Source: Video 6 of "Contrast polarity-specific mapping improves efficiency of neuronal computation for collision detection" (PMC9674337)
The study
The authors image calcium in the lobula giant movement detector (LGMD), a single identified visual neuron of adult Schistocerca americana, in the opened head of the animal, while light (ON) or dark (OFF) stimuli are shown to the right eye. They ask how ON and OFF inputs are arranged on its dendrites.

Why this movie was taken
It shows one trial with a small ON (brighter than background) dot moving across the visual field. The LGMD was filled with the calcium dye Oregon Green BAPTA-1 (brighter when calcium rises). Wide-field CCD camera; grey level is calculated dF/F, the change relative to pre-stimulus baseline, not raw fluorescence. Captions of companion movies, at least one from this same cell, place dendritic field C at the top (centre to right), in focus; field A is out of focus, lower down. 5 frames per second, shown at real speed; many file frames are repeats. Scale bar 100 µm. No clock; when the dot moves is not marked in the two frames seen.

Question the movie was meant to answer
Where and when does dendritic calcium change as the dot moves, and does the location depend on dot position?

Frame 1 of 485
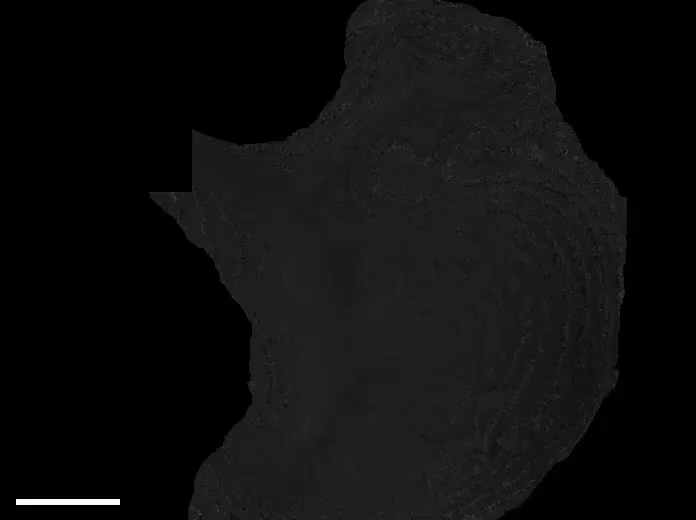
The LGMD is at rest here: dF/F is nearly uniform across its dendrites, and no branch in field C (the focused upper part) or field A (lower, out of focus) stands out. The faint speckle is probably noise, and the fine nested lines follow smooth intensity gradients, so they are probably steps in the image rather than dendrites. Because dF/F is relative, this flat map means calcium is near its pre-stimulus level, not that calcium is absent.

This single neuron in the lobula pools visual signals from across one eye and drives the DCMD neuron one spike for one spike (PMC5947989), so approach warnings reach motor centres. Earlier work showed that field A receives excitatory input laid out as a map of the eye, so neighbouring points in space reach neighbouring branches (PMC5947989). There, calcium is reported to enter exclusively through nicotinic acetylcholine receptors (PMC5997271). Fields B and C were classically assigned feedforward inhibition, which would not by itself be expected to raise calcium.

The moving bright dot will probe which branches its ON pathway excites. If ON synapses form a map, a calcium rise should shift along the dendrites as the dot travels; if they are scattered or converge, the rise should stay in place or spread broadly. Oregon Green BAPTA-1 reports calcium, not voltage, so outside field A synaptic entry and voltage-gated entry would look alike, and inhibition could go unseen.

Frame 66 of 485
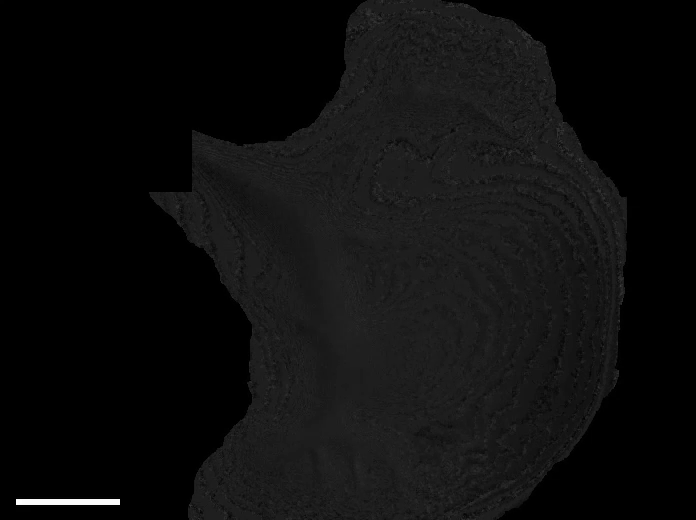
The LGMD shows no localized calcium response yet: dF/F stays near baseline in both fields, and no branch brightens in field C or in the out-of-focus field A. A faint, broad darkening develops within the first second along the concave flank of the arbor below field C, with a slightly brighter ridge beside it, and then persists. It is far smoother than a fine branch and appears before any dot, so slight tissue drift, shifting the edge of a thick process, probably explains it better than a fall in dendritic calcium. It should not be read as inhibition.

This quiet stretch suggests that background synaptic activity is not driving calcium transients large enough to detect here. Either the dot has not yet moved through the receptive field, or its ON input is still too weak for the dye to report; the frames cannot separate these.

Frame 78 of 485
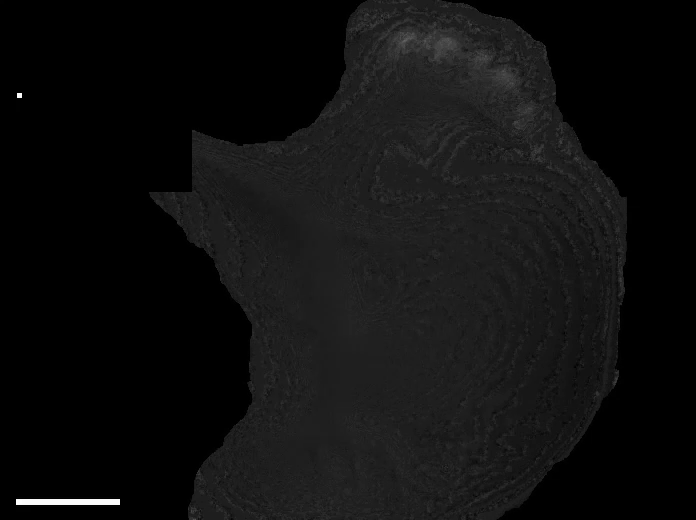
The LGMD now responds to the bright dot, and the main response is in field C: calcium rises in about five separate patches strung along an arc roughly 140 µm long near the field's distal margin. When the dot's marker first shows, field C is still flat; one camera frame (0.2 s) later the patches are there. The marker appears already about 8% of the way along its path, so the dot may have entered slightly earlier than drawn, and the true delay could be several tenths of a second. The earlier quiet is therefore best explained by the absence of the dot, or its very recent entry, not by weak input.

A dot this small activating several patches at once suggests that its ON input spreads over many field C branches instead of landing on one. The rise also argues that field C receives excitation, not only the inhibition classically assigned to it. Calcium probably enters through nicotinic receptors, voltage-gated channels or both; the dye cannot tell. A very faint rise also starts at the lowest edge of field A, several times weaker than the patches and blurred by defocus, so it is only suggestive. Whether the patches shift with the dot cannot yet be judged.

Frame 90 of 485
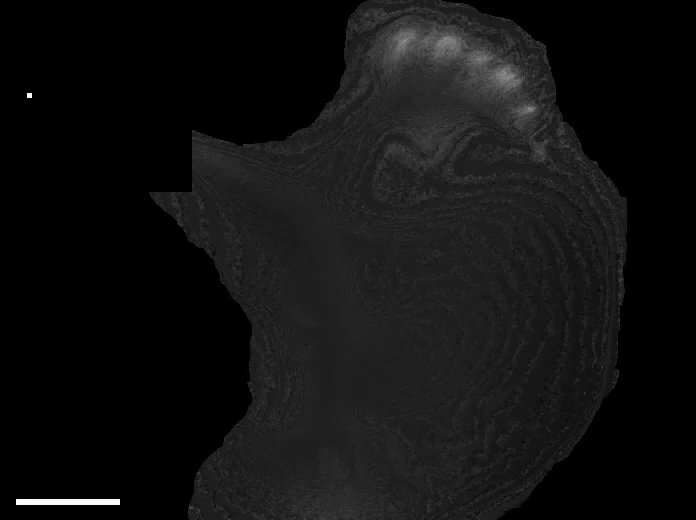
Calcium keeps building in field C as the bright dot moves on: the same five patches along the distal arc grow brighter without changing place, and only a faint small spot joins at the end of the arc nearest field A. The ON input is therefore strengthening at sites already active rather than recruiting new branches in sequence. Successive ON signals probably add up, because calcium is cleared slowly and the dye responds slowly. The dot has covered only a short distance, so this favours broad convergence over a fine map but does not settle it.

A fainter rise now fills the gaps between patches and reaches toward the field's base. Wide-field blur probably explains much of it, though depolarization spreading along the dendrites and opening voltage-gated calcium channels could contribute; diffusion of buffered calcium that far seems too slow. The thick process that tapers away from the arbor on its concave side, probably the trunk leading toward the spike initiation zone, also begins to brighten. Calcium there could report depolarization and spikes arriving from the dendrites, since low-threshold calcium channels are placed near that zone (PMC5947989).

Most of field A stays near baseline. A faint, diffuse brightening at its lowest edge is still growing, which makes a weak response more likely than out-of-focus drift.

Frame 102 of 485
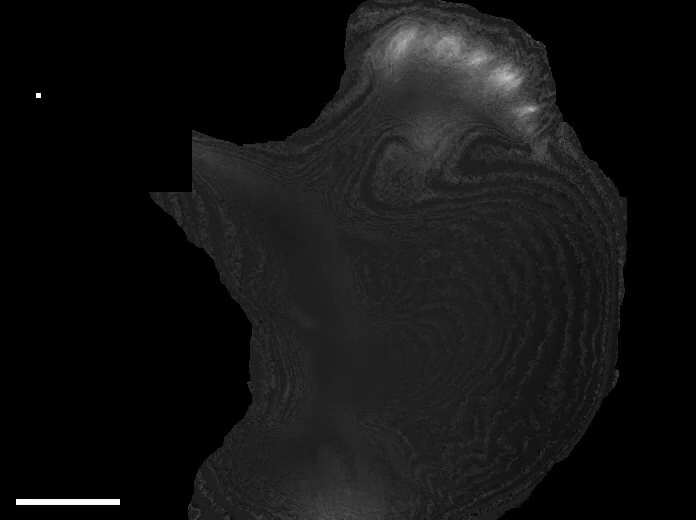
Field C keeps responding at the same sites as the bright dot advances, and every patch gains calcium. The third and fourth grow by about half, the first and fifth by about a third, and the second least. The patches are therefore not rising in lockstep, so their local inputs or calcium clearance probably differ somewhat. The balance among them shifts a little, but no peak travels along the arc with the dot, which still favours broadly converging ON input over a fine map.

The diffuse rise toward the base of field C also strengthens, consistent with blur from the brighter patches or with depolarization spreading through the dendrites. The probable trunk brightens in step with field C, as expected if the dendritic excitation is reaching it.

The faint brightening at field A's lowest edge has grown steadily alongside field C while most of field A stays flat. That makes a genuine, restricted ON response more likely, and a mapped input could produce it. It is too blurred to assign to a branch, and drift remains possible.

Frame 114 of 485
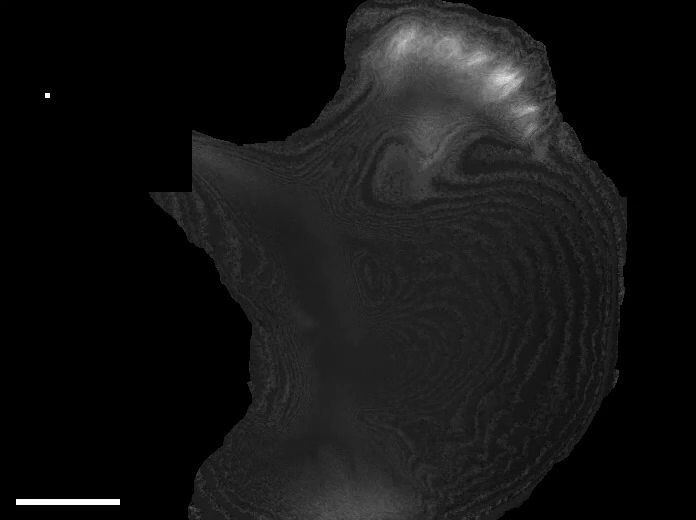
Calcium entry in field C is now tilting toward the end of the arc nearest field A. The fourth patch becomes clearly the strongest, the fifth strengthens, and a sixth site becomes distinct about 20 µm beyond the fifth, while the first two patches still gain but only slowly. I earlier said that no peak travels along the arc; this steady redistribution weakens that claim. It could mean that the ON input is coarsely ordered, with broad overlap, so that the advancing dot favours different branches. Earlier saturation, adaptation or calcium clearance at the first sites would look similar, and every original patch remains active.

The rise near field C's base also strengthens, and a dimmer zone separates it from the arc. Simple blur from the patches therefore explains it less well; spreading depolarization opening calcium channels there, or separate synaptic input, is plausible. The probable trunk keeps brightening too.

Field A's lowest edge brightens further while the rest stays near baseline, and its strongest point moves slightly along the margin. This supports a restricted response, though drift is still possible.

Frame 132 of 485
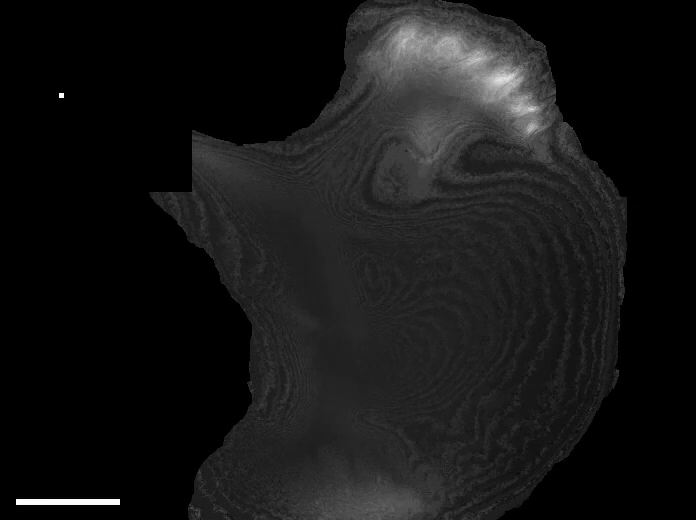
Calcium in field C is still shifting toward the arc's end nearest field A, but the overall rise is nearing a plateau. As the dot advances, the sixth site strengthens most, by nearly half, into a compact peak; the fourth stays strongest with little further gain; the first stops gaining while the space between it and its neighbour fills in. Newly driven branches therefore gain calcium while the earliest ones level off. This adds support for coarsely ordered ON input, though local adaptation remains an alternative. All sites stay active together, so each position of the dot probably reaches widely overlapping branches, and slow calcium clearance and dye kinetics blur the order further.

The first patch's lost contrast could reflect calcium spreading locally within its branches, weaker input there, or wide-field blur. The rise at field C's base and in the probable trunk has largely stopped growing.

Field A behaves differently: its response at the lower edge is still gaining, and its strongest point shifts about 30 µm along the margin toward the convex side. That suits neighbouring branches being recruited in turn better than drift, although defocus prevents assigning it to branches.

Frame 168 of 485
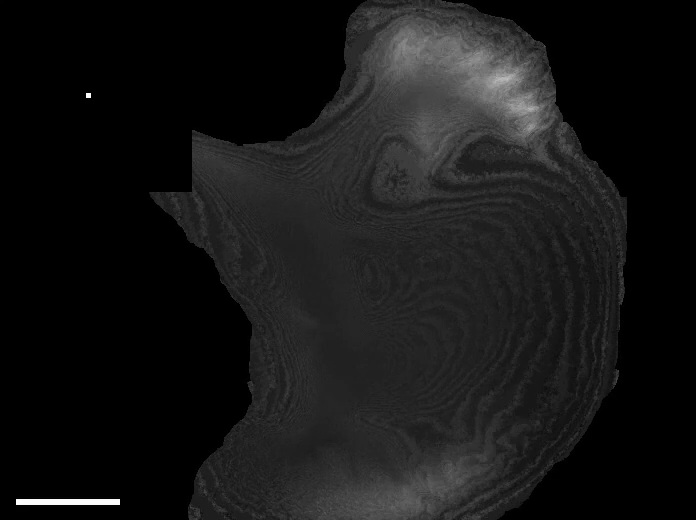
Field C reaches its peak and begins to lose calcium although the bright dot is still moving. All six sites top out within about half a second of each other, roughly two to two and a half seconds after the dot's marker appeared, and then fall together. The first three fall to between two thirds and three quarters of their peak and blend into a more continuous glow; the fourth to sixth keep slightly more and stand out. No new site appears beyond the sixth. The tilt along the arc persists, but the shared peak and the halt in its advance weaken the case for ordered ON input. Clearance is probably outpacing entry: ON synapses may be adapting, inhibition may be growing, or the dot may be reaching a less effective part of the eye's view. Loss of sharp peaks fits calcium evening out locally within branches. The base and the probable trunk start to dim with field C.

Field A does not. The front of its raised zone runs about 70 µm farther along the lower margin toward the arbor's convex side, and branches there brighten as field C fades. Such a shift with the dot is what mapped input would produce, and it makes simple drift unlikely, though defocus still hides which branches are involved.

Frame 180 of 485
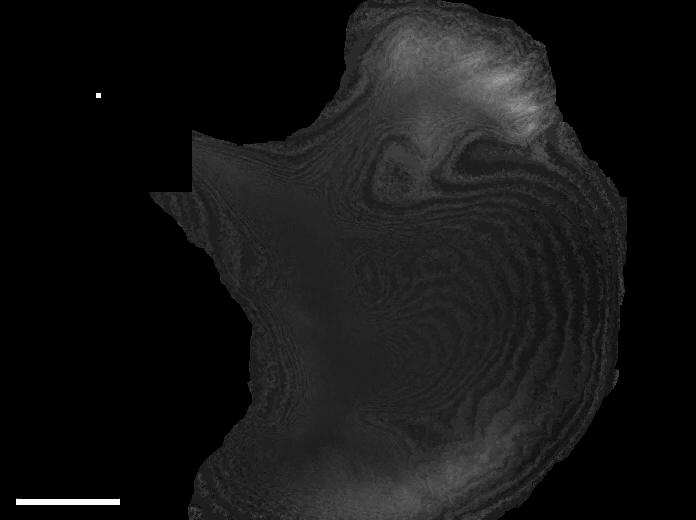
Field C keeps losing calcium while field A's response moves on, so the two fields are behaving differently under the same moving dot. In field C the fourth to sixth patches dim together and stay the strongest, the early patches fade further into an even glow, and the base and probable trunk dim too. No site is newly driven. Such a shared decline, with the pattern nearly fixed, fits calcium being pumped out and buffered faster than it enters as ON drive weakens across the field. Adaptation of the inputs or growing inhibition could each cause this, and the dye cannot separate them.

In field A, the front of the raised zone advances about 40 µm farther up the convex side within 0.4 s, branches there brighten clearly, and the trailing part weakens. Loss behind with gain ahead suggests that neighbouring branches are excited in turn, as field A's known map would predict. It strengthens the case against drift, although defocus still smears the peak and makes its position approximate.

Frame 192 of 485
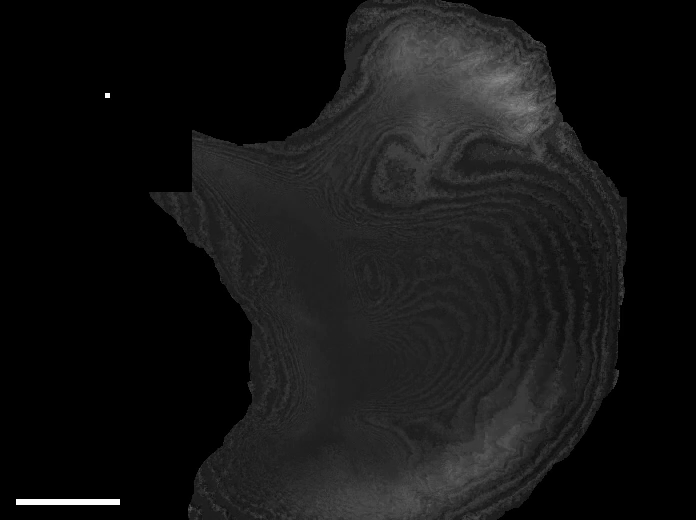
Field A is still passing excitation along its branches while field C winds down. The raised calcium along field A's lower margin advances again up the convex side: branches at the front brighten markedly while the lower, trailing part fades further. Because this continues in the same direction as the dot steadily moves, successive neighbouring ON inputs now look the likeliest cause, as field A's known map would predict. The trailing fade shows calcium clearing once local drive passes, though slow clearance and defocus stretch the zone well beyond the branches being driven.

Field C dims throughout, with its fourth to sixth patches still strongest and none newly driven. The dot evidently still excites the LGMD, so the overall loss of an effective stimulus, one explanation I offered for field C's decline, is now less likely. Adaptation of field C's own ON inputs or inhibition confined to that field fits better, unless its inputs simply view a different part of the dot's path.

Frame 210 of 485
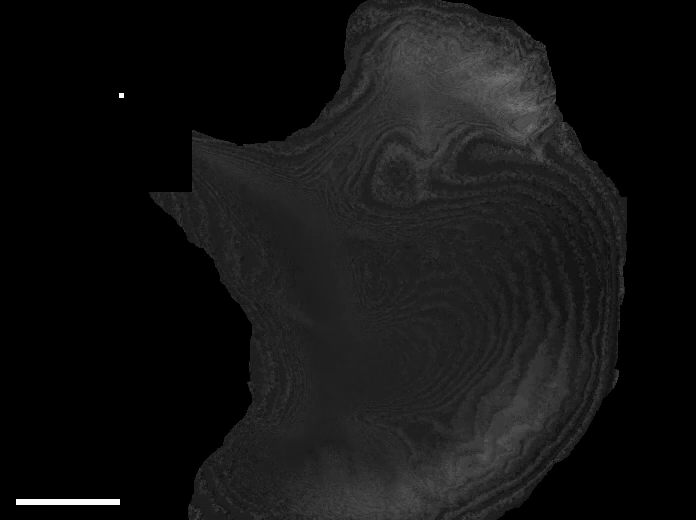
Field A's calcium response travels rather than accumulates. The front of the raised zone climbs about 50 µm farther along the convex side in 0.6 s as the bright dot advances, the lower, trailing part fades, and the travelling peak becomes no stronger than before. This suggests that each group of branches gets only brief ON drive before the excitation passes to its neighbours, with calcium cleared behind. Defocus leaves the exact pace uncertain, but the continued shift in one direction adds support for mapped input.

Field C keeps losing calcium along the whole arc. The fourth and fifth patches lose their bright cores, so the fourth to sixth now stand out less from the dim glow of the early sites, and the base fades too. The decline is gradual and no branch is newly driven, which fits pumps and buffers removing calcium left from earlier entry, with little fresh ON input. Adaptation, inhibition within field C, or a dot now outside the region its inputs view best all remain possible reasons for that weak drive.

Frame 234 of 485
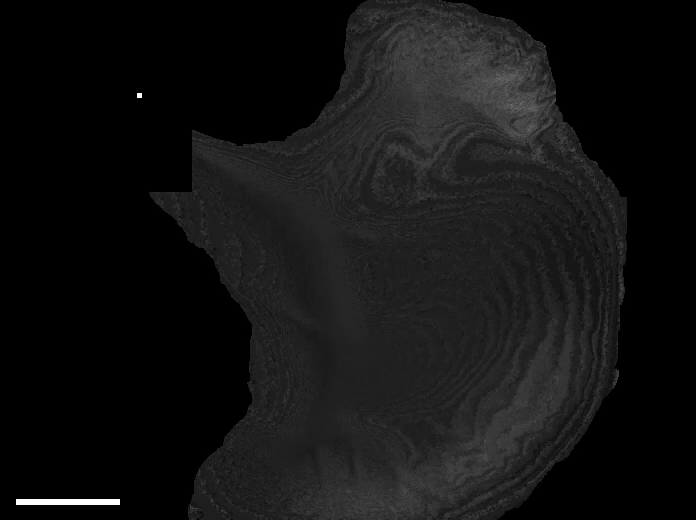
Field C and most of field A are now losing calcium even though the bright dot keeps moving, but field A's handover is not over. Its trailing, lower part fades clearly, while the branches farthest up the convex side still gain a little and the front creeps about 20 µm farther. Because calcium rises ahead of the front, the shift is not just faster fading behind. This still fits mapped ON input handing excitation from branch to branch, only more weakly: the newly driven branches add less calcium than clearance removes elsewhere. Adaptation, weaker ON drive from this part of the eye, or stronger defocus there could all explain that.

Field C declines slowly and evenly: the fourth to sixth patches remain its strongest sites but keep flattening into the surrounding glow, and its base dims too. No branch is newly recruited, so residual calcium is probably being cleared with little fresh entry.

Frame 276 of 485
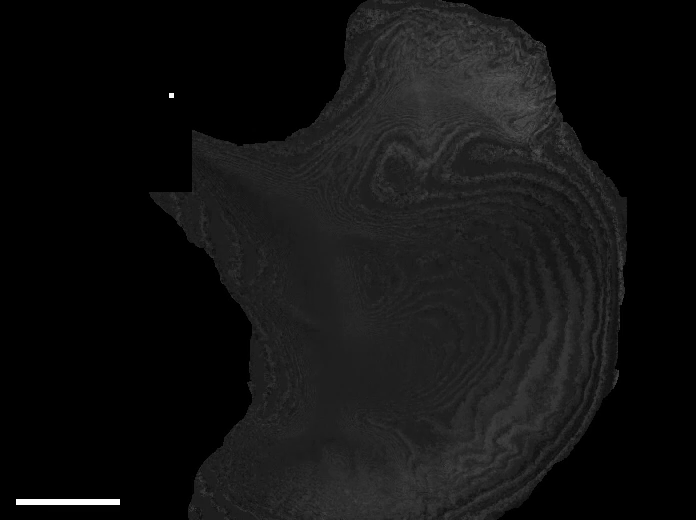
The LGMD is returning toward baseline over most of its arbor while the bright dot still moves, yet field A's response has not stopped travelling. Calcium falls along its lower margin and the lower convex side, while branches still farther up the convex side rise weakly, carrying the front about 40 µm on in 1.4 s, slower than before. The peak there is only about a third of the strongest seen earlier. The handover between neighbouring branches therefore continues but is fading, which extends the evidence for a map in field A. The dot may be crossing a less effective part of the eye's view, the ON pathway may have adapted, or the driven branches may lie farther out of focus.

In field C the decline is slow and steady. The fourth to sixth patches have almost merged into one dim glow, still strongest at the end nearest field A, while the early sites and base fade too. No branch is newly driven. This gradual tail fits pumps clearing residual calcium, with slow release from buffers and the dye probably prolonging it.

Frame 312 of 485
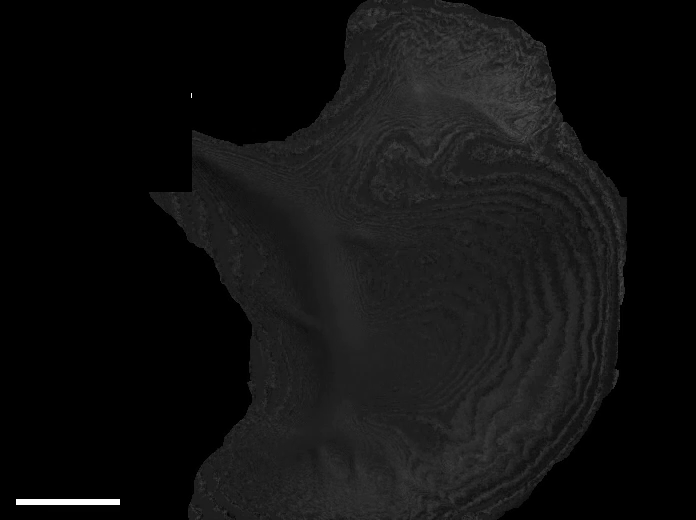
The LGMD keeps clearing calcium in both fields as the bright dot reaches the end of its path, where its marker narrows to a sliver but has not yet gone. Neither field gains calcium as the dot approaches this edge, and an OFF response to its disappearance cannot be judged while the sliver remains.

Field C's late sites fade into a weak glow, still strongest toward field A. This slow tail fits pumps removing residual calcium, perhaps prolonged by the dye's own buffering. A faint spot now stands out at the field's base, but its surroundings are dimming, so it is probably slower clearance in a thicker branch or slight movement, not fresh input. Field A's raised zone also weakens along its lower margin and over most of the convex side, with no further clear advance.

Along the arbor's concave flank, the dark band deepens again beside a slightly brighter ridge. The probable trunk's calcium signal has faded from this region, so the paired pattern shows once more. It fits tissue drift better than bleaching and makes the smallest late changes less trustworthy.

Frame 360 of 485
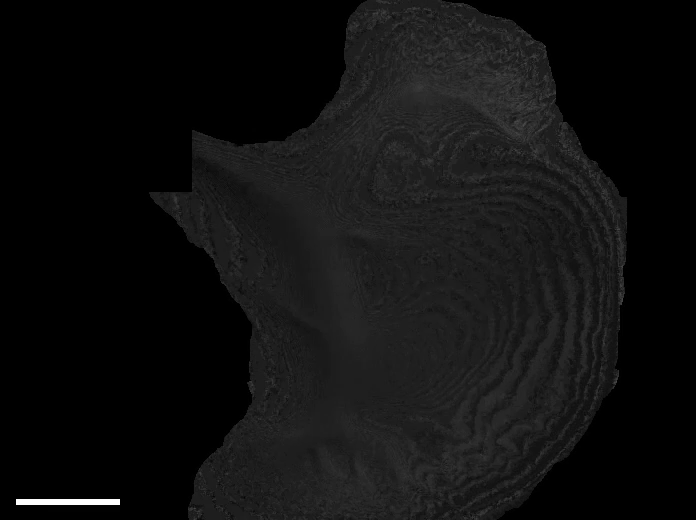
The LGMD settles further toward baseline, and removing the dot does not re-excite it. The dot's marker lingers as a motionless sliver and disappears only partway through this interval, which gives the first test for an OFF response: in the moments after it disappears, no branch of field C or field A gains calcium. Any OFF input from the loss of so small a sliver is therefore absent or too weak for the dye to report.

Field C's remaining glow, still strongest at the end nearest field A, keeps thinning slowly, with no step when the stimulus ends. Residual calcium is thus probably being pumped out with little ongoing synaptic entry, even before the dot was gone. The faint spot at the field's base fades too, which fits slow clearance better than fresh input. Field A's lower margin also dims without shifting. The dark band along the concave flank persists, consistent with tissue drift.

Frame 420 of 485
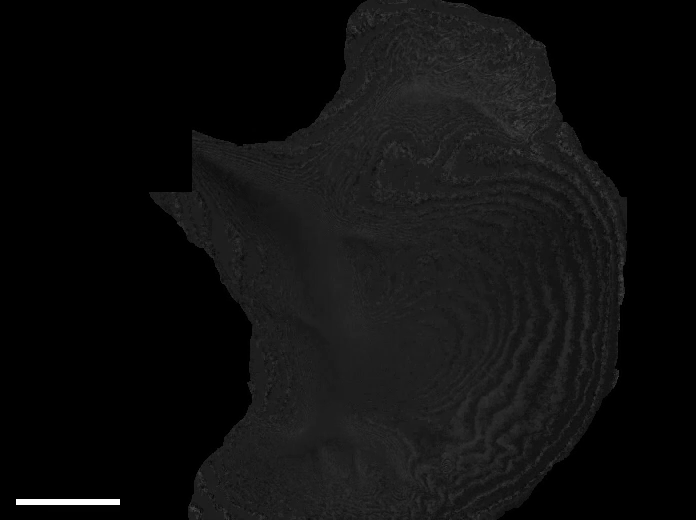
The LGMD is almost back at its resting calcium level, and nothing re-excites it after the dot has gone. Field C's remaining glow thins further without any step. Only a faint trace is left toward field A and at the field's base, and the trace at the base loses its last compact spot. Such a smooth tail fits pumps removing residual calcium, probably slowed by buffers and the dye. It also suggests that the loss of signal is true recovery: the early and late sites end close to the same level, with no lasting calcium rise at either.

This longer quiet period strengthens the view that the dot's disappearance causes no detectable delayed OFF response, although the small sliver that vanished was a weak test. Field A's lower margin fades slightly with no further shift, so this interval adds nothing to the evidence for its map. The dark band along the concave flank outlasts most of the calcium signal, as expected of drift or bleaching rather than synaptic activity.

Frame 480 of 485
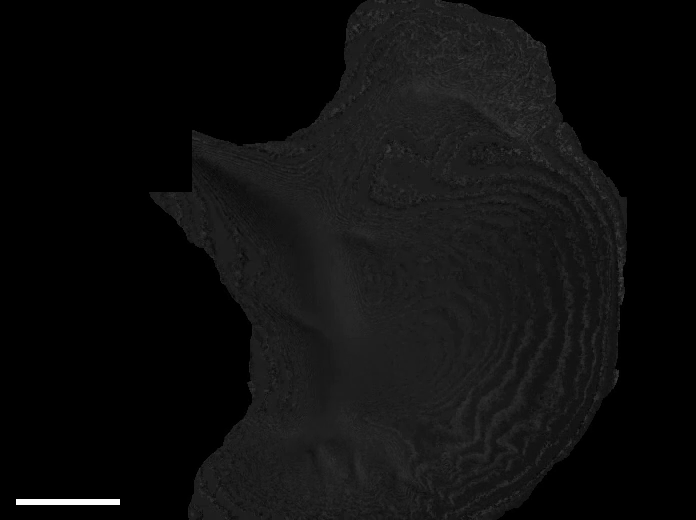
The LGMD has essentially recovered: calcium sits near its pre-stimulus level in both fields, and no branch is re-excited in this last stretch. Field C's trace toward field A thins almost into the background. Pumps have therefore probably removed nearly all the calcium that entered during the ON response, and the patches were transient activity, not lasting damage or dye redistribution. Field A's lower margin shows no further clear change.

The dark band along the concave flank and its paired brighter ridge become slightly stronger while the dendrites stay quiet, which again points to slow tissue movement rather than inhibition.

Over this one trial, the small bright dot drove several field C sites almost together, with only a coarse tilt along the arc, while field A's weaker, blurred response travelled along its margin for most of the dot's passage. That suggests broad ON convergence in field C and probably mapped ON input in field A. One path and one direction cannot say whether field C's early decline reflects dot position, adaptation or inhibition.

